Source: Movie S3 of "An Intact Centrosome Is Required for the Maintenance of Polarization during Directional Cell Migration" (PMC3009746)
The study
The authors use a femtosecond near-infrared laser to irradiate the centrosome, or a control spot of cytoplasm, in cultured migrating cells (human U2OS and rat kangaroo kidney epithelial PtK2), then follow cell shape, migration and cytoskeleton to test what the centrosome does in polarized migration.

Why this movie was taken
It is the wound-healing part of the study. A confluent PtK2 monolayer stably expressing YFP-centrin-2 (used to find the centrosome for targeting; not visible here) was scratched with a pipette tip, leaving an open cell-free wound. One cell at the wound edge had its centrosome irradiated; it is outlined in white on the first frame only. Neighbouring cells were not irradiated and serve as controls. Single-panel phase contrast time lapse, grey scale, one frame every 10 min for about 10.6 h; clock in minutes at top left, starting at 0. Cells kept at 37°C. No scale bar in the frames. It is not stated whether the first frame is just before or just after irradiation.

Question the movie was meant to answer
How do the irradiated cell and its non-irradiated neighbours behave, in shape, position and movement, relative to the open wound over time?

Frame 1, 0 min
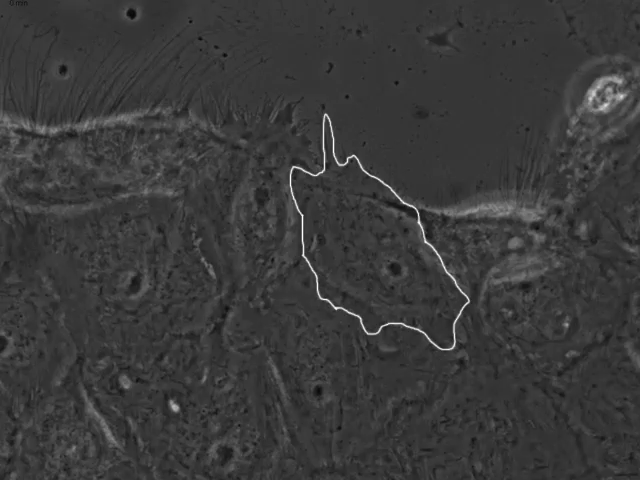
The system is a sheet of PtK2 kidney epithelial cells that has just lost neighbours on one side. In epithelia generally, cells at such a free edge polarize: Rac- and Arp2/3-driven actin pushes a lamellipodium into the gap, myosin II pulls the body and rear along, and cell-cell junctions transmit the pull to the rows behind. The centrosome, the main microtubule organizer, often sits between nucleus and leading edge and may bias microtubules and Golgi traffic forward. Destroying it in one edge cell tests whether that cell can still hold its front toward the wound and advance with its untreated neighbours.

At 0 min the sheet has not yet begun to spread. The margins of the edge cells on both sides of the target are thick, phase-bright and smoothly curved, and long thin fibres run from them over the bare substrate. These are probably retraction fibres, left as the cells recoiled after the scratch, with contractile actin along the margin. The outlined cell is flat and still joined to its neighbours, with one nucleus and its dark nucleolus well behind a front that carries a narrow spike into the wound. A rounded, bright cell at the far margin is poorly spread, perhaps scratch-damaged. Phase contrast cannot show whether the centrosome is already gone.

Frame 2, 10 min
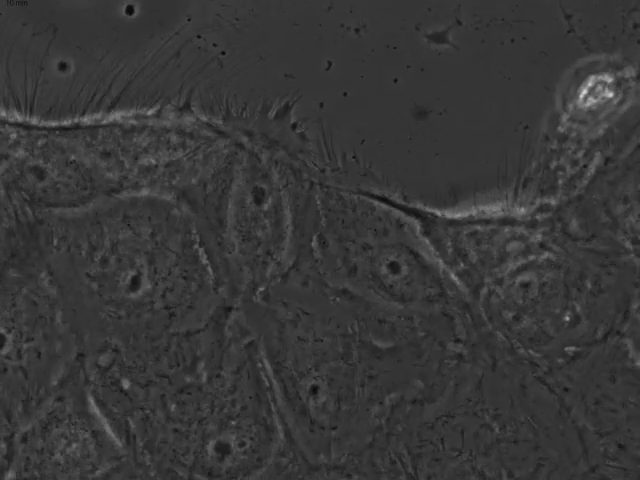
The two flanks of the edge are already behaving differently, and the target holds its place between them. The thick margin of the untreated cells beyond the narrow neighbour has begun to move into the wound. Across the target's other flank, the neighbour's margin still sags back slightly. Both margins stay thick and bright, so contractile actomyosin probably still dominates. Straightening of a taut marginal bundle could explain the first, and continued recoil after the scratch the second. The target's nucleus has not moved, and a thin strip of membrane still lies ahead of its dark marginal band. Short, straight fibres now stand clear along that strip, where its spike and front were outlined. They are probably retraction fibres, and the membrane between them may have withdrawn a little, but the outline hid this edge at the start.

The target's border with the neighbour on its wound-side flank is a bright ridge, and the narrow cell on its other side has thicker, brighter borders. This suggests that the cells are contracting and thickening along their junctions. The outline partly covered the ridge in the first frame, and a small focus shift could add to the change. Nothing yet separates the irradiated cell from a cell recovering from scratch injury.

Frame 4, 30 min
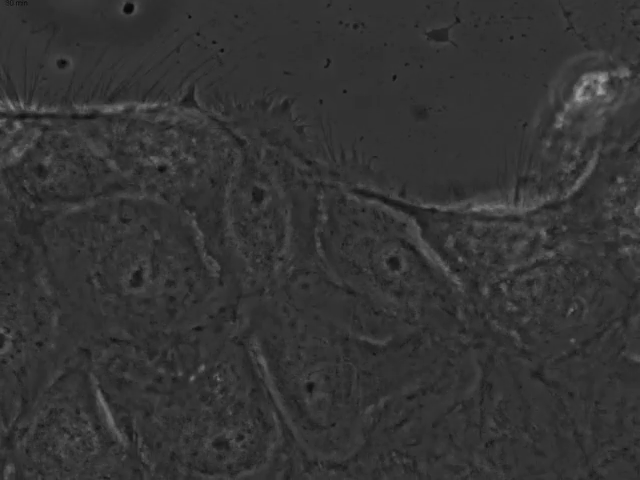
The edge is reorganizing, with the untreated cells changing most. In the edge cells beyond the narrow neighbour, the sagging margin has kept moving steadily a short way into the wound and straightened, while the nucleus behind it has stayed put. This fits early protrusion, or a contractile actin bundle pulling taut; no broad lamellipodium is visible yet. On the other flank, the margin no longer sags further and now runs as one smooth concave arc up alongside the rounded cell. In other epithelia such arcs often carry actomyosin cables strung between adhesions, probably the case here. The rounded cell is less bright, which may mean it is starting to flatten, although softer focus contributes.

The target cell has held its place: its front and nucleus are almost unchanged, and the ridge on its flank remains thick, so that junction seems intact. A second, thinner bright border now runs along its side facing the narrow neighbour, inside the area first outlined. The thick cell body is therefore probably beginning to draw together between its two flanks. The narrow neighbour has not advanced either, so stillness alone does not yet reveal a centrosome defect.

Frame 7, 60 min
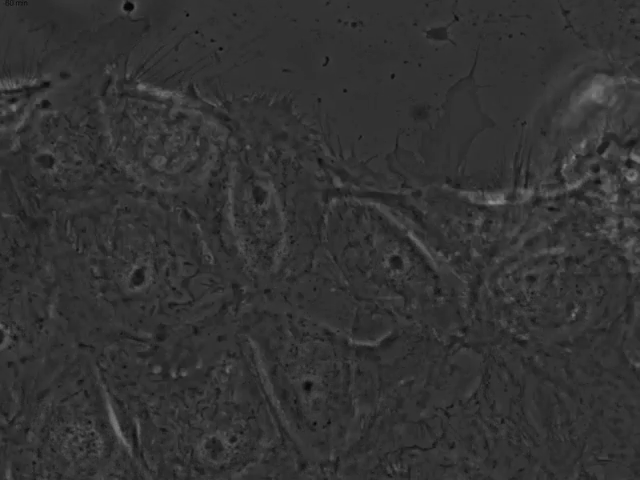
The untreated edge cells have now switched from contraction to protrusion, on both sides of the target. In the cell across the target's bright flank, a small ruffle appears in the wound by 40 min, a faint sheet by 50 min, and by 60 min a broad, very thin lamella drawn out to a point. On the opposite side, beyond the narrow cell, a faint wedge of sheet lies ahead of the margin by 40 min; the thick margin then opens a gap by 50 min, and the sheet spreads far through it. On both sides, thin membrane is therefore seen ahead of the margin while the margin is still thick and unbroken. Rac- and Arp2/3-driven actin assembly is the likely engine. Protrusion apparently starts beneath or through the contractile bundle, which loosens or parts afterwards, perhaps as new adhesions take its load. Nuclei behind these sheets have moved only a short way, so protrusion precedes body translocation.

The target's nucleus is still, and its flank ridge has thinned into a bright border arching over its front. A low membrane strip lies ahead of it, but it merges with the neighbour's lamella, so ownership is unclear. The target has made no clear lamella of its own, yet neither has the narrow neighbour, whose fringe remains short; a centrosome effect is still unproven.

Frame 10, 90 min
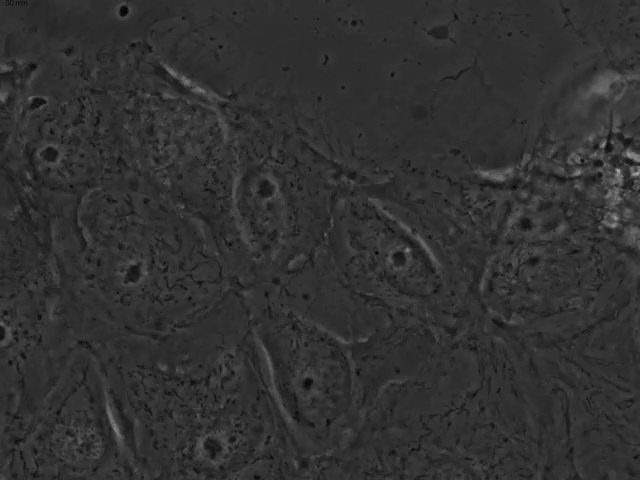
The untreated edge cells are now flattening as well as protruding: their tense, thick margin is giving way to thin, spread cytoplasm. The cell beyond the narrow neighbour keeps only a short, oblique bright band, with thin sheet beyond it. On the other flank, the concave margin shortens and advances steadily into the wound, and from 80 min a nucleus behind it comes into view, probably because the cytoplasm over it has thinned. Dark threads, likely mitochondria, also sharpen across the sheet, although better focus may contribute. The flanking cell's lamella has a less distinct outline and a small ruffle by 90 min, so it is still remodelling.

The narrow neighbour has traded its spiky fringe for a smoother, thin front, so it has joined the spreading. The target has not visibly: its nucleus is nearly still, its flank ridge has shortened and drawn closer to the nucleus, and its neighbours' fronts appear to converge ahead of its tip. This is the first hint that it lags, but crowding could explain it as well as centrosome loss.

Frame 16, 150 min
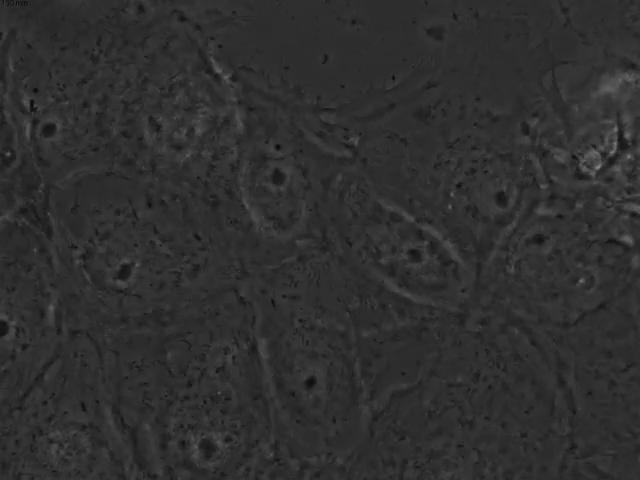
The untreated edge cells have moved from protrusion to whole-body advance, while the irradiated cell moves sideways and is left behind the front. Across the target's bright flank, the neighbour's thick concave margin shrinks from about 110 min and is nearly gone by 140 min. Over the same period its nucleus shifts steadily toward the wound and toward the space ahead of the target. The narrow neighbour's nucleus gains about as much ground. Probably the marginal actomyosin is relaxing as adhesions form under the new lamella, letting contraction haul the body forward.

The target's nucleus travels about as far as its neighbours' nuclei do, but almost parallel to the wound, away from the cell's pointed tip, with almost no gain toward the wound. It is therefore not immobile; what is missing is wound-directed movement, although neighbours could be pushing it aside. From about 120 min its rear-facing border thickens into a second bright ridge, giving a compact lens shape. This suggests lateral compression or contraction. No lamella of its own is evident. By 110 min the neighbours' thin fronts form one outline ahead of it, and by 140 min a thick, bright-tipped fold from the narrow neighbour's side reaches across that space. The lag is clearer than at 90 min, but crowding by faster neighbours remains an alternative to centrosome loss.

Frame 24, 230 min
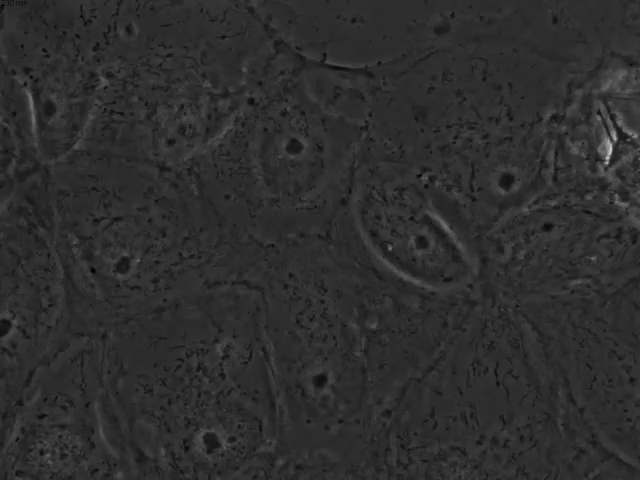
The untreated neighbours close the front ahead of the irradiated cell, which stays compact but begins to creep toward the wound behind them. The neighbours' free margin advances steadily from 160 min as a smooth concave arc, sharp by 180 min. Lamellipodial push with actomyosin tension along the arc is probable. The narrow neighbour's nucleus moves clearly toward the wound as bright borders around it fade, suggesting flattening; the flanking cell's nucleus gains about half as much ground.

Once a small whole-field drift is discounted, the target's nucleus gains about a third as much as the narrow neighbour's and somewhat less than the flanking cell's. Its rear border moves forward with the nucleus, so the whole body is shifting. By 180–200 min the rear-facing ridge lengthens and curls around the formerly pointed end, as if that tip has been drawn in and blunted. The wound-side ridge later shortens, which may mean local flattening, but no distinct lamella appears.

An untreated cell far along the sheet also has paired bright borders by about 190 min, so this thickening is not specific to centrosome loss. The target moves more slowly than its edge neighbours rather than failing to move. Enclosure by neighbours, or being towed through its junctions, could contribute.

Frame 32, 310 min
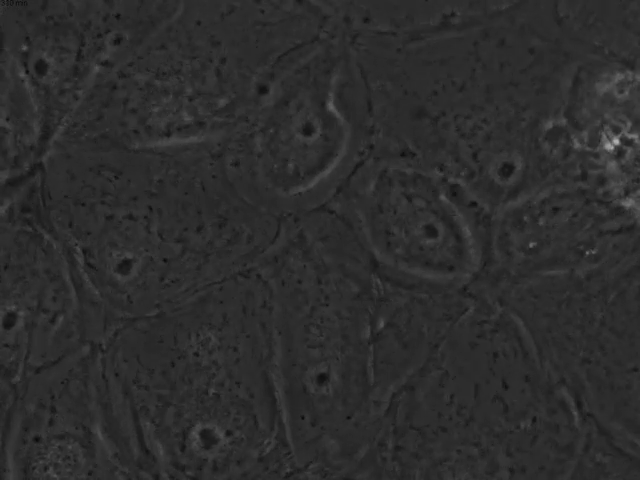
The untreated sheet keeps advancing and its edge is relaxing, while the irradiated cell keeps creeping behind the front. The free margin ahead moves steadily into the wound, and its concave arc straightens and loses its bright rim, probably as the edge thins and tension along it falls.

The narrow neighbour's nucleus advances too, though more slowly than before. From about 260 min a short bright bend appears on its target-facing side, growing by 310 min into a long curved ridge. A border farther along the sheet also brightens. Untreated cells can therefore round and thicken like the target, probably through cortical contraction or crowding.

The target's rear ridge fades and its wound-side end gains a blunt, distinct border, so the lens becomes a broader polygon, suggesting partial flattening. Its nucleus edges toward the wound about as far as the flanking cell's and about half as far as the narrow neighbour's, while also sliding along the sheet. With no lamella of its own visible, passive carriage by neighbours is as plausible as its own motility.

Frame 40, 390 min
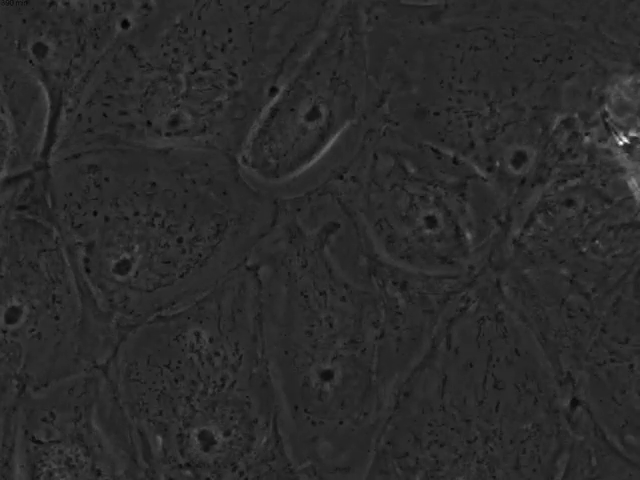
The untreated sheet keeps closing the wound, and the irradiated cell keeps moving slowly with it. The leading margin has nearly left the field, so the front has passed far beyond the target. The narrow neighbour's nucleus advances, while nuclei in the rows behind hardly shift. The target's nucleus goes about three quarters as far toward the wound, and the flanking cell's roughly matches it. The target thus trails rather than stays frozen, although being carried by its neighbours remains possible.

The two central cells change shape in opposite ways. By 340 min the narrow neighbour gains a second bright border opposite its first, making a compact teardrop that tapers toward the wound, probably by cortical contraction or lateral squeezing. From 350 min the target's ridge facing the flanking cell fades to a short remnant while its rear-side ridge persists and lies farther from the nucleus than before, suggesting partial flattening. An untreated cell can therefore be compact and still advance, so compactness alone is unlikely to explain the target's lag. The target still shows no distinct lamella.

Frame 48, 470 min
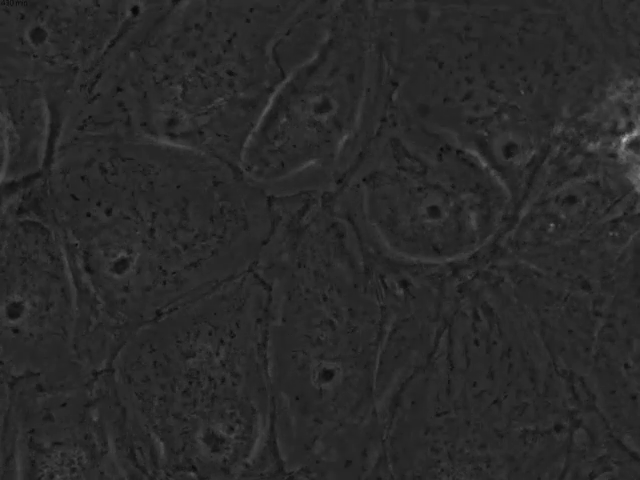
The irradiated cell is now advancing at about its edge neighbours' pace, though it stays behind the front. Its own pace has hardly changed; the match comes mainly from the narrow neighbour, which slows and makes almost no ground from about 420 min. The target's nucleus and thick rear border shift toward the wound together, so the whole body is translocating. Nuclei in the row directly behind barely move, so this is not field drift. The target still shows no distinct lamella, and the flanking cell's nucleus moves forward a similar distance, so being carried through junctions remains possible.

The target also broadens. From about 430 min its rear ridge extends around the side toward the flanking cell, while the inner ridge remnant there fades, probably as the cell body spreads into its thin margin. The narrow neighbour's target-facing ridge shortens and breaks into segments from 440 min, suggesting local relaxation, while its opposite border stays bright.

Behind the target, dark threads in the rear-row cell become more obviously fanned toward the shared border. They may be mitochondria aligned by cytoskeletal tension as this cell stretches forward.

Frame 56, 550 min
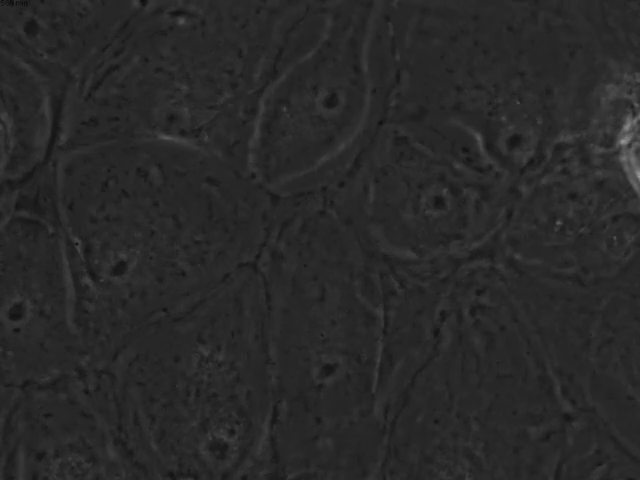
The irradiated cell keeps creeping toward the wound and is now flattening. Its nucleus advances about as far as those of the narrow neighbour and the flanking cell, while rear-row nuclei share no common shift, one creeping forward and another slipping back. Its ridge facing the flanking cell separates from the rear arc by about 520 min and shrinks to a short hook. The rear arc then fades into segments by 540–550 min, while short folds appear in the cytoplasm beside the flanking cell. Cortical tension is probably falling as the thick body spreads, though softer focus late on exaggerates the fading. No lamella of its own is visible, so carriage by neighbours remains possible.

The narrow neighbour does the reverse: its broken target-facing ridge rejoins by about 510–520 min into one long, smooth border. The relaxation suggested at 470 min was therefore temporary, and thickening comes and goes in an untreated cell.

Beyond the flanking cell, a thick body gains a smooth, bright curved border by 540 min, suggesting rounding or crowding; mitosis cannot be judged.

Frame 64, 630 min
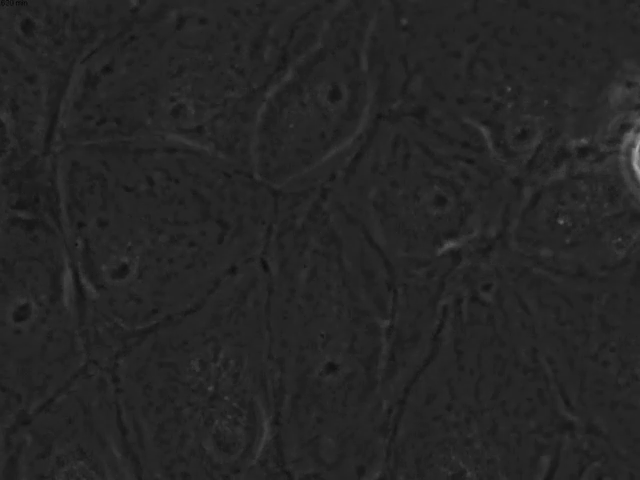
The irradiated cell ends the movie flattened but has stopped gaining ground, while its untreated neighbours still creep forward. Its nucleus moves no more than the slight drift of the rear-row nuclei, whereas those of the narrow neighbour and flanking cell advance a little. The pace-matching seen from 390 to 550 min was therefore not sustained.

The target's rear arc breaks up by about 590–600 min, leaving a broad, thin body with dark threads, probably mitochondria, fanning toward its wound-side border. A short bright ridge appears behind its nucleus at 620 min and strengthens by 630 min, probably a new local contraction or membrane fold; it could belong to the rear-row cell. The narrow neighbour keeps its long borders, though fainter, as it advances.

Overall, the target survives, changes shape and stays within the sheet, but never shows a distinct lamella or leads. This fits impaired wound-directed polarity after centrosome irradiation, but with one cell enclosed by neighbours and no cytoplasm-irradiated control here, crowding or laser damage remains possible.

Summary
A wounded PtK2 sheet closes its gap as edge cells polarize, push out lamellae, pull their bodies forward and stay joined to the rows behind. In the first 10 min one flank of the edge began to move into the wound while the other still sagged slightly, with probable retraction fibres ahead of both. By 60 min untreated edge cells had thin lamellae in the wound, probably driven by Rac and Arp2/3. Their thick margins flattened from about 90 min and their nuclei then advanced. By about 110 min their sheets had joined ahead of the irradiated cell, and by 390 min the front had nearly left the field. Rear-row nuclei moved little.

The irradiated cell made no distinct lamella. Its body drew together into a lens by 150 min as its nucleus moved along the wound rather than toward it. From about 180 to 550 min it crept toward the wound at a roughly steady, slow pace, and from about 250 min it gradually flattened. Its neighbours slowed, so the paces matched at 390–550 min. It then nearly stopped, and remained in the sheet to 630 min.

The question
The movie answers the descriptive question clearly for this one cell. Untreated neighbours extended lamellae (60 min), closed ranks ahead of the irradiated cell (110–150 min) and moved on into the wound. The irradiated cell lost its place at the free edge and changed from a spread cell to a compact lens and then a broad, flat one (0, 150–230 and 630 min). It was not immobile: its nucleus moved toward the wound about three fifths as far as the narrow neighbour's. From 110 min, when the flanking cell's nucleus can be followed, it moved about four fifths as far as that one.

The movie only partly answers why. Early sideways movement and the later lag fit lost wound-directed polarity, but crowding, laser damage and passive carriage remain possible, and centrosome loss is not visible. In the study's companion U2OS movies, one cell hit at the centrosome became round, while one hit in the cytoplasm stayed elongated with a concave rear; this argues against laser damage alone, but in another cell type. Other work disagrees on how much the centrosome matters: centriole-less RPE cells at a wound edge moved faster but with poor directional persistence [PMC6369537], whereas endothelial cells without centrosomes polarized and migrated normally [PMC5898915].

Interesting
Untreated cells thicken too. The narrow neighbour gained a bright ridge from about 260 min and paired bright borders by 340 min, partly lost one by 470 min and regained it, while still advancing. This could be pulsed cortical contraction or squeezing by neighbours. I am sure of the shape change, not its cause. Live myosin II imaging with blebbistatin, plus cell-height measurement, would test it.

Thin membrane appeared ahead of the thick margin at 40 min, before the margin opened or faded at 50–60 min. Protrusion may therefore start beneath or through the marginal actomyosin and help it loosen, rather than wait for its release. The order is visible, though only at 10 min resolution; causation is a guess. Cutting the margin by laser, or blocking Arp2/3 and watching whether the margin still opens, would test it.

Several cell borders converge just behind the irradiated cell at 230 and 390 min, with dark threads, probably mitochondria, fanned toward this point in the rear cell. The slow cell may act as a mechanical anchor that stretches followers. Confidence is low to moderate. Traction-force microscopy, junction cutting and mitochondrial and microtubule labels would test it, with cytoplasm-irradiated edge cells as controls.

